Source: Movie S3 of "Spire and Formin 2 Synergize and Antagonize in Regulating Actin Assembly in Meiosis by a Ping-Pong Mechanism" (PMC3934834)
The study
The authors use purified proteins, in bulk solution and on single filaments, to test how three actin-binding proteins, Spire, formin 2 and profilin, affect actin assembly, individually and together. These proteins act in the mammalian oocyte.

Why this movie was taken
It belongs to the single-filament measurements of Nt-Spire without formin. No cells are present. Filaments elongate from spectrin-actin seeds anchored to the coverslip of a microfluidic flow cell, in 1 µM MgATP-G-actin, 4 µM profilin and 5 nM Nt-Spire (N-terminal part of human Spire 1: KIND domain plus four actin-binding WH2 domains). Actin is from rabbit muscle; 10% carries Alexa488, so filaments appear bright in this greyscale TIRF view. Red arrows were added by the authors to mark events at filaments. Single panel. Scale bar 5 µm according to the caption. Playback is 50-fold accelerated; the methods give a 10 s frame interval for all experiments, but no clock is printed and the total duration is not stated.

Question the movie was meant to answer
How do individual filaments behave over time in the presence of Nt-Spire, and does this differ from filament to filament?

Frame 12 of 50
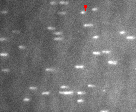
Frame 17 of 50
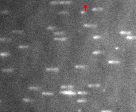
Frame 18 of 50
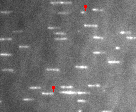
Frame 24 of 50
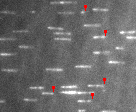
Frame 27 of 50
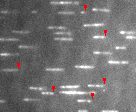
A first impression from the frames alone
New arrests come in a burst, not at a constant rate per free end. Seen: counting first appearances of the authors' marks, about 2 arise up to frame 21, about 9 in frames 22-31, about 8 in frames 32-42 and none in frames 43-50, although a dozen or so ends remain unmarked. Established: one-step capture from a constant 5 nM pool should give a constant hazard per free end, so arrests should be most frequent early, when nearly all ends are free. Inference: the hazard seems to rise several-fold mid-movie and then fall. Spire may reach the chamber late, reach ends better on longer filaments (for example by first binding filament sides), or be mimicked by longer filaments touching the glass. The marking criterion or chance may contribute. The notes pooled everything into one capture rate and would miss this.

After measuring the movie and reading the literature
Filament stops begin late, perhaps from delayed Spire
In this one movie none of the 26 growing filaments that could be scored automatically stopped in the first 17 frames and many stopped later, most simply because the capping protein reached them only part-way through, although the movie carries no record of when it was added.

The tests that would settle the cause cannot be run: the movie has no record of when Spire was added, no Spire-free control and no replicate. What follows separates what is seen from what is inferred.

Nt-Spire stops growth by occupying the fast-growing end of an actin filament. If a fixed 5 nM pool binds in one step, each free end has a constant chance of stopping, so most stops should come early. The first reader saw the authors' marks cluster in mid-movie.

Seen: the late onset is real. The 20 marks appear from frame 9 to 42, and the first belongs to a spot that never grew. With fully automatic stop detection, 0 of 26 growing ends stop by frame 17, where a constant hazard predicts 6.4 stops (P 0.0016) and the published 5 nM rate about 25. Artificial early pauses are almost always recovered. The hazard is then about 0.0015 per s in frames 18-29 and 0.006 per s later; this second rise is supported by automatic stops (p=0.009) but not by marks alone (p=0.11-0.26). The fall after frame 43 is not established, because few free ends remain.

Inferred: the likeliest cause, at about 60%, is delayed exposure. The paper timed arrests from the addition of Nt-Spire to profilin-actin already flowing over the filaments, and Figure 5A shows no lag from that point. The movie starts from invisible seeds, so its first stretch may be growth without working Spire. The later hazard is close to the published 5 nM rate. The background drops lastingly at frame 30.

Against this, the caption names no switch, and six marked ends stop in frames 18-29, before that drop. Filaments also blur slightly from frame 29, so the drop may be focus, and the slowing of growth is only 6 of 8 never-stopped ends, p=0.08. A delay in filament age fits the marks slightly better than one in calendar time, but nearly all filaments start together, so length- or age-dependent capture is neither excluded nor shown.

Arrests also last too long: 3 restarts in 338 frames, against about 34 predicted by the published off-rate (Figures 6E and S5D). The six arrests marked by frame 29 never restart. Some stops may not be simple Spire caps; pauses without Spire are known.

In short, the gap is genuine in this one movie, and most simply a clock problem. It says little about how Spire captures ends until a replicate records the switch and a Spire-free control is shown.

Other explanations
A. Hazard rises with filament age or length: about 10%. For: better fit of an age delay; no stop below about 10 px; about 2 stops expected and 0 seen in 60 young free-end frames of late starters. Against: nearly all filaments start together, so age, length and calendar time are confounded; five late starters are too few to separate them. The lag-free Figure 5A does not test this if those filaments were already grown.
B. Stops not caused by Spire (touching the glass, light-induced pausing): about 20% as the main cause, and more for the early stops. For: the 6 arrests marked by frame 29 never restart in 161 frames where about 16 restarts are expected; later ones restart 3 times where about 18 are expected. Occasional barbed-end pauses without Spire are published (PMC4375888). Against: the paper's capping rate depends on Spire dose, and Figure 5A's kymograph has reversible pauses. Untested here: no Spire-free movie.
C. Marking bias or chance alone: about 5%. Constant hazard is rejected by automatic stops (P 0.0016) and marks (P 0.001), and early pauses are detectable. Chance is enough for the apparent fall after frame 43.
About 5% is left for causes not listed.

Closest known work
PMC3934834 (source, opened): nearest. Same assay; single-exponential arrest timed from Spire addition. What is left as new is only that the movie shows a stop-free start that its caption does not explain, and that its arrests outlast the published off-rate.
PMC4660058 (opened): same microscope and camera type and the same kind of seeds; the fraction of filaments changing growth 'on addition of formin or CP or PA to the flow' is plotted against time. Same timing convention; not Spire.
PMC4375888 (opened): occasional barbed-end pauses in tethered filaments, with surface effects and photo-dimerization discussed. Bears on rival B; no Spire.
Titles and openings from six searches showed no length-dependent or delayed Spire capture; those papers were not otherwise opened.

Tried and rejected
Early stops missed by tracking: rejected by injected pauses. By-eye bias: repeated with automatic stops only; the early gap stays, the late hazard drops from about 0.0095 to 0.006 per s. Significant slowing at frame 30: weakened to 6 of 8 ends, p=0.08, once paused ends are left out. A front crossing the field: no correlation with x (rho 0.14, p=0.60) or y (rho -0.13, p=0.61). Drift or dropped frames at frame 30: shift under 0.2 px, no jump in growth. Global rescaling: background falls while filament signal broadly does not, but focus is not excluded. A hazard fall after frame 43: too few free ends. Likelihoods printed for the constant and calendar models in a check were miscomputed; corrected in a check. S1 and S2 as controls: unsuitable.

